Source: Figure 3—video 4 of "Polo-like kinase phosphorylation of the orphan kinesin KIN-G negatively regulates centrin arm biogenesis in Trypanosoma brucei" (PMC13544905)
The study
The authors ask whether TbPLK phosphorylates KIN-G, a kinesin motor of this parasite, and what phosphorylation at particular residues does to the motor in vitro and in cells.

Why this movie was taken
It is one of a set comparing wild-type KIN-G with single-residue mutants in a microtubule-binding and -gliding assay. No cells are present. Purified recombinant KIN-G carrying T284D (Thr284, in a microtubule-binding motif of the motor domain, changed to aspartate to mimic phosphorylation) was attached to a glass coverslip in a flow chamber. Rhodamine-labelled, Taxol-stabilised microtubules made from porcine brain tubulin (red) were then added with ATP. KIN-G itself is not labelled. Some microtubules can stick to the glass nonspecifically. Single panel, confocal microscope, one image every 5 s; the printed clock (min:s) runs from 02:00 to 07:00. The caption gives a 10 µm scale bar, but none is evident in the two frames checked.

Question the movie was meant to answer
Do microtubules attach to a surface coated with this KIN-G mutant, and what do they do over time?

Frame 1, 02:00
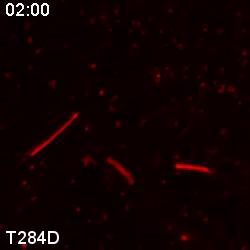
This is a kinesin motor reduced to its essentials: purified KIN-G fixed to glass, ATP as fuel, and Taxol-stabilised microtubules that should neither grow nor shrink appreciably. In a working gliding assay, surface-held kinesin heads catch a microtubule, hydrolyse ATP and step along its lattice; because the motors cannot travel, the microtubule slides instead. Here Thr284, in a microtubule-binding motif, is replaced by aspartate. Its negative charge may mimic phosphate and could weaken the motor's grip on tubulin's acidic surface, so the test is whether filaments are captured, held and moved.

At two minutes, only three clear microtubules lie at or near the surface, one long and nearly straight, two shorter. The two sharply defined filaments are probably held along much of their length. The short one between them is dimmer, blurred and slightly bent, so it may be loosely tethered, fluctuating or partly out of focus. The scattered puncta are probably tubulin fragments or aggregates; they do not report KIN-G, which is unlabelled.

Sparse attachment would fit weak binding, but without the wild-type field it does not establish it, and nonspecific sticking could account for any of these filaments. One frame cannot show gliding; sustained displacement along a filament's own axis would be the evidence.

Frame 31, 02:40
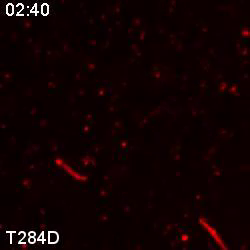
The T284D motor is clearly working: surface-held KIN-G captures microtubules and drives them over the glass, so the phosphate-mimicking charge does not abolish binding or ATP-driven force production. All three original filaments slide along their own axes. The long one and the middle one leave in diverging directions, while the third crosses toward the side where the long one began. Because their courses differ while many puncta stay put, bulk flow or stage drift cannot explain the motion, nor can nonspecific sticking. They keep their length until they reach the edge, which rules out tubulin loss at one end.

Long and short microtubules mostly advance at similar rates, as expected when motor stepping rather than filament drag sets the speed. The third filament is briefly disturbed at 02:35: just past a fixed cluster of puncta its front gains only about half as much as its rear, and the shaft between bends into a shallow V. The tip probably met resistance there while motors behind kept pushing. By 02:40 its front has veered onto a new course and moves at the usual rate, while its rear still lies on the old heading, so motors on the new course have probably gripped the deflected tip. A new microtubule has also appeared near one corner, well inside the edge, so it may have landed.

The middle filament, which I called possibly loosely tethered, was being transported. Any milder defect needs the wild-type comparison.

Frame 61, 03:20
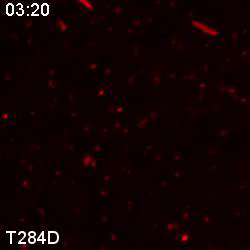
T284D KIN-G keeps transporting microtubules without a visible pause or release. The bent filament straightens within 5 s as its rear leaves the old heading, supporting the earlier idea that the leading tip found motors on a new course and the rest was drawn after it. It then glides out at a nearly constant rate, roughly half its length every 5 s.

The other filament slides out at about the same rate in nearly the opposite direction. Each microtubule's own polarity, read by the motor heads, probably sets its course whatever the orientation of the motors on the glass. That heading also makes it likely that this filament landed in the field rather than gliding in from the nearby edge.

A microtubule then enters from one side at a similar speed, curving slightly, so motors are active there too. Another filament and a much shorter object have just appeared; their motion is not yet established. Passing traffic keeps the field sparse, so a low count alone need not mean weak capture.

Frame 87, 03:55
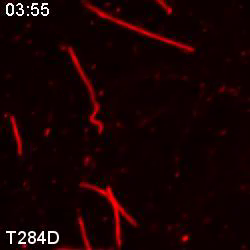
T284D KIN-G now captures microtubules from solution as well as moving those that glide in. Two filaments appear too far inside to have arrived at the prevailing speed, so they probably landed. One shows up by 03:50 with its rear still dim, and by 03:55 its whole length is sharp, as if the rest has settled onto the motors; its lower part is now kinked. The other, gently curved, is first seen at 03:55, lying across a filament that had glided in from the edge since 03:40. This burst more likely reflects supply from solution than a sudden change in the motor.

The entering long microtubule, a tiny fragment and the filaments coming in from opposite edges all advance at nearly the same rate. The long one and the fragment differ greatly in length, which strengthens the view that motor stepping sets the speed.

Gliding is not always smooth. The short upper filament slows at its front, buckles and curls into a hook; probably its leading end is pinned while motors push from behind. It then seems to straighten at the edge, where a segment stays put for 10 s, though this could be a new arrival. The kinked filament's sharp zigzag may be similar compression, since heat alone rarely bends microtubules so tightly.

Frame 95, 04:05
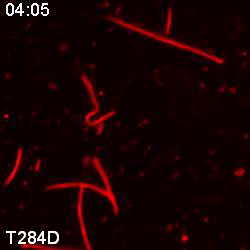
T284D KIN-G keeps every tracked microtubule sliding, and the kinked one shows how motors push past an obstacle. Its rear advances about as far as the freely gliding long filament does, while its leading tip stays fixed and the bend between them folds tighter. That supports a pinned tip compressed from behind. By 04:05 a new front points away from the bend, and a short stub remains where the tip had been. The filament and stub together roughly match the original length, so it probably snapped at the sharp bend, though a separate fragment there is possible.

The crossing pair slide apart along their own axes without slowing, one presumably riding over the other, so motors hold each well enough to pass. The short filament near the side edge curves, and its rear follows its front's path, as expected if successive motors guide it. Even tiny pieces move at this common rate.

The segment that had stalled at the upper edge now advances inward; whether it is the earlier hooked filament, freed, remains unclear.

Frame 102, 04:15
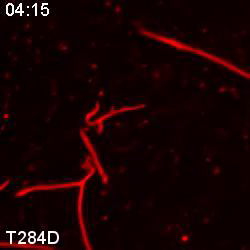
T284D KIN-G keeps driving microtubules at one common rate, and two of them now show what follows when a leading tip meets an obstacle. The kinked filament has escaped: its new front advances about as far as its rear, and as far as the unobstructed long filament, while the hairpin stays in place. The lattice is now being threaded through the bend rather than compressed, probably because motors along the path hold that shape. The stub stays behind without moving, which supports breakage at the pinned tip, though the break itself was not resolved.

Lower down, the filament entering from the edge passes the crossing one, then reaches a stationary punctum. By 04:15 its tip has lagged there and the shaft bows sideways, so motors behind are probably pushing against a jam; collision with the neighbouring filament could contribute.

The short upper filament meets the long one, crosses at 04:10, then is no longer separate. A brighter stretch on the long filament suggests it swung alongside, although detachment is possible.

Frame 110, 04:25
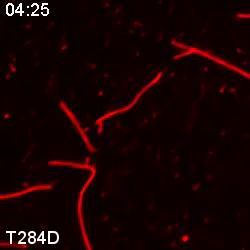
T284D KIN-G keeps pushing through both jams, so each obstacle redirects a microtubule without stalling it for long. The upper kinked filament is drawn right through its hairpin: its rear traces the bend and leaves it, while the stub stays behind. Its free tip has also veered onto a new heading, and the shaft follows. The hairpin was therefore a path, probably held by surface motors, not a permanent deformation of the lattice.

The lower filament repeats the sequence. Between 04:15 and 04:20 its bowed front becomes a new arm pointing sideways from a sharp bend. By 04:25 the arm has lengthened at about the rate the freely gliding crossing filament moves, so lattice is being fed round the bend. The small bright spot at the obstacle is the fixed cluster that has been there since the start, the same one beside which the first deflected filament bent at 02:35. Nothing shows that a tip was left behind here, and the cluster probably acts as a standing obstacle on the glass.

The short upper filament reappears on one side of the long one, then the other, making detachment unlikely; it probably slid across. The long filament keeps moving, so crossings do not stop the motors.

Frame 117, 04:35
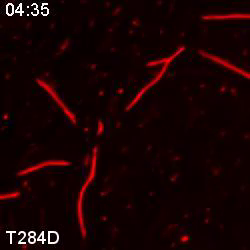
T284D KIN-G probably severs a microtubule. The lower filament's lattice feeds round its bend at about the gliding rate until the arm is nearly a quarter of the field long. By 04:30, however, the arm and the shaft are separate at the sharp bend, and by 04:35 a wide gap lies between them. Unlike the upper filament, it did not thread through whole. The lattice may have snapped where motors pushing from behind and motors pulling the arm folded it most tightly, although two overlapping filaments remain possible, because the parent still ran beyond the edge and its length cannot be checked.

Both pieces keep gliding. The arm leaves sideways, while the shaft's new front straightens onto its old heading and soon advances at about the common rate. This fits fragments that keep the parent's polarity and still hold motors. The arm does not visibly shorten, as expected with Taxol.

The stub near the upper hairpin and the fixed cluster at the lower obstacle stay put. Higher up, the escaped filament and the short one pass in opposite directions without slowing, again implying that each microtubule's polarity sets its course.

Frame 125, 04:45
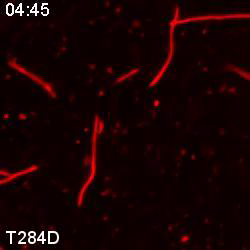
T284D KIN-G keeps both products of the apparent break gliding at the common rate, about one sixteenth of the field's width per 5 s at each end. The shaft holds its length, and its rear follows the bend its front took, so motors along the path still guide it. Its new front passes the fixed cluster and then the upper stub, which stay put; these are obstacles only for a tip that catches on them. The arm straightens and glides out with its length unchanged until the edge. This fits stable fragments, but does not exclude two filaments that had overlapped.

The escaped filament veers again: by 04:40 its leading part has swung onto a new heading, and the rest follows. A tip beyond its last motor probably fluctuates until another binds it. The short filament separates intact on the opposite course, confirming that it merely crossed. By 04:45 another filament's tip reaches the escaped one; the outcome is not yet visible.

The departing filament near the opposite edge has a dim, blurred rear, probably lifted from the glass where few motors hold it.

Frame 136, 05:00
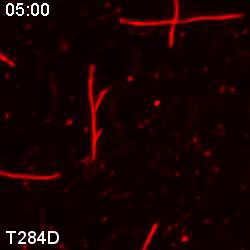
T284D KIN-G keeps microtubules moving through one another's paths. The tip that had just reached the escaped filament crosses it without pausing, while the escaped filament slides out at a similar rate, its rear straightening along the path already taken. Near the opposite edge, one microtubule leaves as another enters. A further one enters from below, so motors are active across the field.

The apparent branches on the shaft are encounters, not growth. The shaft keeps its length while both its ends advance at the common rate. The lower branch is the old stub, which changes position as the shaft passes: after 04:50 it swings or slips by about its own length, so that what had been its lower end is now its upper one. It does not leave with the shaft, so it is probably anchored near one end and free to pivot. The upper branch is the short oppositely moving filament, whose tip reaches a punctum and then bends alongside the shaft by 05:00; whether it will cross is unclear.

That short filament covers only about two thirds of the usual distance per 5 s, so the common rate I described is not universal. With few motors beneath it, local sticking or brief motor loss could slow it.

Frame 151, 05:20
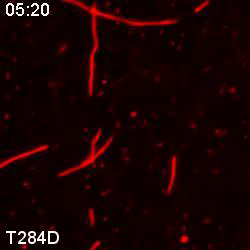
T284D KIN-G moves two microtubules past each other in tight contact without locking them together. The short filament slides down beside the shaft as the shaft slides up, and by 05:15 it lies clear behind the shaft's rear. Opposite travel over the same strip of motors again suggests that each lattice's polarity sets its direction. It still moves slightly slower than its neighbours, but a new piece even shorter than it glides at nearly the full rate, so shortness alone does not explain the lag.

The curved filament from the side reaches the fixed cluster at the lower obstacle and passes without stalling, so that obstacle catches some tips only. It then meets the short filament, whose front may be bending along it; the outcome is unclear.

The long upper filament's rear ripples and straightens by 05:20, probably after brief local compression or sideways deflection. The shaft then crosses it and develops a mild kink, yet both its ends keep advancing. Fresh arrivals show that motor activity persists.

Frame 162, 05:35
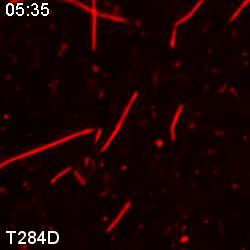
T284D KIN-G keeps two opposed microtubules moving even when one steers the other. The short filament's front turns along the curved filament, then continues along its track in the opposite direction. At 05:30 they look like one long curve, but by 05:35 both have emerged with their lengths kept, so they had overlapped rather than joined. Contact probably bent the short one's leading tip until motors there gripped it. It now glides at close to the common rate, so its earlier lag was probably a local, temporary hindrance. A fixed piece stays where its rear had seemed to lie, probably the anchored stub; the long filament from the side now reaches it, outcome unclear.

The shaft's kink straightens by 05:25 as it slides out past the long upper filament, so that strain was elastic. On the far side, an entering filament's tip swings sharply onto a new heading after 05:30, probably after catching an off-course motor, though an obstacle is possible. New arrivals show continuing activity.

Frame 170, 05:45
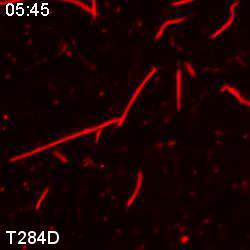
T284D KIN-G probably severs another microtubule. The filament whose tip had swung onto a new heading is replaced by 05:40 with two pieces: one about the length of the swung arm, carrying on down its new course, and a longer curved one whose front resumes the parent's original line. Their lengths add up to the parent's, whose rear had just reached the edge at 05:35. The motors probably pulled the arm and pushed the shaft until the lattice failed at the kink, as in the lower filament earlier, so my steering-only account now looks incomplete; a second filament arriving there remains possible, though the matching lengths make it less likely.

Its neighbour shows compression without breakage. Its front gains only about half the usual distance by 05:40 while the lattice behind folds into a sharp bend, then it gains the full distance and the bend eases.

The long filament from the side slides past the anchored stub without stalling. Its tip then meets the curved filament's rear, making an apparent branch, but both keep moving, so motors on each still drive it independently. Its rear has now entered with no visible pause.

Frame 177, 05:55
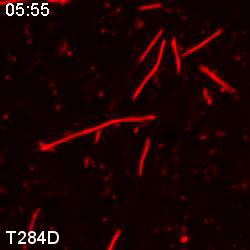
T284D KIN-G keeps feeding microtubules along tracks set by their leading ends, and bends relax as they move on. The two bent filaments near the upper edge straighten by 05:55 as their rears reach track the fronts had already taken. Their lengths are kept, so this bending was elastic.

The filament entering from the opposite side to the long one glides through without a jam. Its tip looks hooked at 05:45 because it lies over a small group of puncta that has been fixed there since the start. Its front goes on covering about the usual distance, and by 05:50 the puncta are left beneath and behind it. There is therefore no sign that it snapped, and these fixed particles do not catch every tip.

The apparent branch on the long filament resolves into two independently gliding microtubules, as thought. The long one's front veers while both its ends advance at the common rate. A tiny fragment moving the other way now overlaps its rear, making it look forked; whether the fragment is slowed is unclear.

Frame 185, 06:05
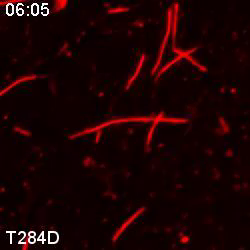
T284D KIN-G now gains a microtubule from solution while continuing to drive the others. At 06:05 a filament reaches nearly a fifth of the way into the field from a side edge where none was visible 5 s earlier. That is about three times the usual gliding distance, so it probably landed. Its dim tip may not yet be held by motors.

The tiny fragment at the long filament's rear was not slowed: by 06:00 it has separated, and it continues the opposite way at nearly the common rate. Contact therefore did not lock the two together. Another short filament crosses the long one, and both keep advancing, which again favours motors driving each lattice independently.

Near the upper edge, two microtubules cross on different headings, making an X. The sharp corner beside it is a meeting of two filaments, not a new kink: one is moving up and away while another's front reaches its track. That front may be starting to turn along the track, but overlap hides its tip.

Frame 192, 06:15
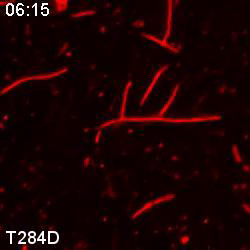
T284D KIN-G has now engaged the microtubule that probably landed at 06:05. Its dim tip is sharply defined by 06:10, having gained less than the usual distance, and by 06:15 its front has advanced further and veered while its rear has just come into view. Motors probably gripped the previously loose tip and now draw the shaft inward.

The X near the upper edge comes apart into filaments gliding independently, one down and one up and across, each at about the common rate with its length roughly kept. Correcting my suggestion of a turn, the upward-moving front went straight over its neighbours' tracks, so contact deflects some tips but not others, perhaps depending on how firmly the tip is already held.

On the long filament, one apparent branch is a microtubule just clearing it and the other is one arriving, whose passage is not yet visible. The hook at its rear is the anchored stub, still in place. Neither encounter slows the long filament.

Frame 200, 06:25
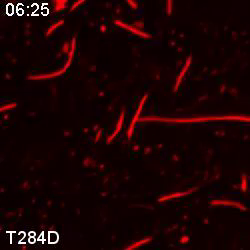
T284D KIN-G carries microtubules in opposite directions over the same patch of glass. Two short filaments cross the long one and continue downward, while a nearly parallel neighbour clears it and moves away upward, all at about the common rate. Their near-parallel tracks make flow an especially poor explanation; opposite lattice polarities probably set the directions. The long filament glides on undisturbed, uncovering the anchored stub in its old place.

The microtubule that probably landed at 06:05 veers sharply upward beside stationary puncta. Its front and rear keep advancing at similar rates and the bend does not tighten, so it was steered rather than jammed. The hook at its tip at 06:20 was probably a fixed piece overlapping it.

Lower down, another filament's leading end dims and seems to advance less than its rear. That tip has probably lifted beyond its last motor, so the apparent shortening need not mean tubulin loss. Fresh filaments keep entering from several edges.

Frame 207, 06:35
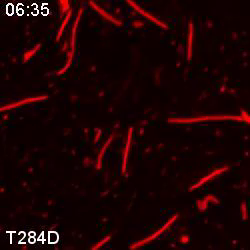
T284D KIN-G now pushes a jammed microtubule into the tightest fold seen so far. In the lower field, a short filament glides freely until 06:30; by 06:35 its front has stayed put while its rear has advanced nearly a full step at the usual rate, crumpling the lattice into a compact hook. The tip has probably caught on the glass or a stuck particle while motors behind kept stepping. Whether the filament will break or slip free is not yet visible.

Its neighbour, whose leading end had dimmed, becomes sharp again by 06:30 and keeps its length as it moves on. This supports a lifted tip regaining motors rather than losing tubulin.

The microtubule that landed at 06:05 draws its rear through the bend its front took, confirming steering without a jam. Another microtubule passes beside it in the opposite direction, and two near-parallel filaments at the upper edge also move oppositely. A tiny piece, less than half the length of the jammed filament, still glides at close to the common rate, so motor activity shows no clear decline.

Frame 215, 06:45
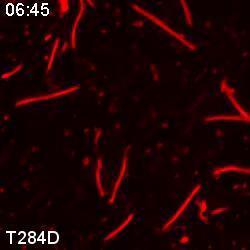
T284D KIN-G keeps one microtubule trapped while every other filament I can follow glides on. In the jammed one, a new arm points down from the fold by 06:40, as if it might escape as earlier kinked filaments did. By 06:45 that arm has gained almost nothing and has curled, while the rear has been drawn into the tangle. Motors are probably still pushing lattice against a pinned front, and the arm finds too little outward traction; breakage inside the tangle cannot be excluded.

At the side edge, the exiting long filament's rear keeps advancing at or slightly above the common rate while an arm grows back into the field from nearly the same point. Their summed visible length hardly changes, so it may be one microtubule turned sharply at its front, although a second one entering there is possible.

The microtubule that landed at 06:05 slides out, its rear straightening along its track. A tiny fragment seems to turn nearly a right angle without stopping, probably because so few motors hold it; it now heads toward the tangle.

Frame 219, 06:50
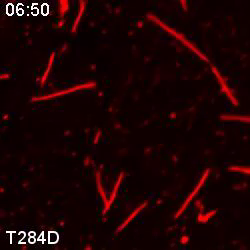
T284D KIN-G now shows that the sharp V at the side edge involved two separate microtubules, at least by this stage. The inward arm has moved free of the edge with little change in length, while the other filament's rear advances outward at the common rate. I leaned towards one filament turned at its front, but the arm was not lengthening at the shaft's expense; either a second microtubule entered there, or the fold snapped out of view. The arm's front also travels somewhat faster than the shaft leaves, which favours two filaments.

The arm's front now faces the long upper filament's, gliding the opposite way, and the tips have almost met; whether they pass is not yet visible. Lower down, two downward-moving filaments converge and their leading ends overlap.

The jammed microtubule's upper fold dims as a bright knot with a short arm forms below. The adjacent tiny fragment probably glided into the tangle, so escape cannot be claimed. Other filaments glide at about the common rate, showing no sign of motor run-down.

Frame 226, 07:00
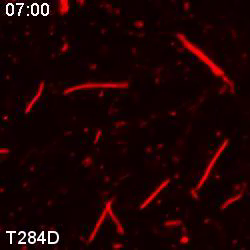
T284D KIN-G resolves the jam: by 06:55 motors have pulled the tangle apart. Two short pieces leave it in roughly opposite directions, each at about the common rate, while a smaller scrap shifts only slightly and is probably tethered. The piece going on across the field is probably the tiny fragment that had glided in: it lies where that fragment would be had it passed through at its earlier rate. The other leaves on nearly the reverse of the course the trapped microtubule came in on, so that microtubule's front was probably turned right round. It is shorter than the filament that jammed, and with the scrap it roughly makes up that length, so a broken tip is plausible but unproven.

The two filaments that met tip to tip pass rather than block each other. By 07:00 they lie side by side in a thick overlap, with the long one's leading end emerging beyond it. Its rear keeps advancing at the common rate, so close antiparallel contact does not lock them. The converging pair below also crosses, going from V to X to inverted V.

At the last time point, microtubules still attach and glide at their usual rate, so T284D clearly leaves KIN-G motile in vitro; any subtler loss of affinity or speed needs the wild-type comparison.

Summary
Surface-held T284D KIN-G captures Taxol-stabilised microtubules and, stepping along them with ATP, slides them over the glass. Three filaments lie in view at 02:00; by 02:40 all had moved along their own axes. Throughout, filaments advance by about one sixteenth of the field's width per 5 s, long or short, with occasional slower stretches. Their different and often opposite courses exclude flow and probably reflect each lattice's polarity. Filaments glided in and some probably landed from solution (around 03:50–03:55 and 06:05), so the field held more microtubules late on than at the start.

Tips that met resistance made the shafts behind them buckle, as early as 02:35. A cluster fixed from the start bent one filament then and jammed another at 04:15. One filament threaded through its hairpin (04:05–04:25), two probably snapped (04:25–04:35, 05:35–05:40), and a tangle jammed from 06:35 came apart by 06:55. Crossing or antiparallel filaments passed without locking together, as at 05:20, 06:15 and 07:00. Whole filaments kept their length, so no growth or shrinkage was evident. Gliding continued at 07:00 without clear slowing.

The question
The movie answers clearly for this mutant: microtubules attach to a T284D-coated surface and glide persistently. Attachment shows best in the probable landing at 06:05 and its engagement by 06:15; gliding shows in 02:00–02:40 and in almost every later interval. Nonspecific sticking may explain some fixed pieces, such as the stub still present at 07:00, but not sustained axial motion.

The companion movies support a working motor. T284A gliding is about as fast as T284D (near 6.7% and 6.3% of the field's width per 5 s). The moving filaments in the wild-type movie are no faster (about 5.2%), and several others there stay in one place. T301D shows no sustained gliding by the same measure, so the assay can reveal loss of activity. T284D begins with fewer filaments than wild type or T284A, but it reaches similar numbers later. These are single fields, assumed to share one magnification, and landing depends on supply, so a small change in affinity or speed cannot be excluded. Aspartate may also imitate phosphate imperfectly.

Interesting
1. Motor force may break microtubules at tight bends. After the lower filament's jam at 04:15, two pieces glide apart by 04:35; in a second case, at 05:40, the pieces' lengths add up to the parent's. Breakage during gliding is common in kinesin-1 assays and has been attributed to light damage or inactive motors [PMC5175155], so confidence in the cause is moderate. Faster imaging of sparse, segmentally labelled microtubules at varied motor density and light dose would test this.

2. Very short microtubules stay attached and glide at nearly the common rate (05:20, 06:35). Several motors may share each one, or a few may hold on for long periods. The observation is fairly secure, the mechanism is not. Motor-density titration and single-molecule run lengths, mutant against wild type, would separate these.

3. Leading tips veer sharply and rears follow (04:25, 04:45, 06:25), and some tips deflect along a neighbour or at a fixed particle while others cross. Sparse motors may leave tips free to fluctuate; confidence is moderate. Measuring path persistence against motor density would test it. Polarity-marked microtubules showed wild-type KIN-G to be plus end-directed [PMC11633155], so minus ends should lead here; the same test on T284D would show whether polarity alone sets direction.

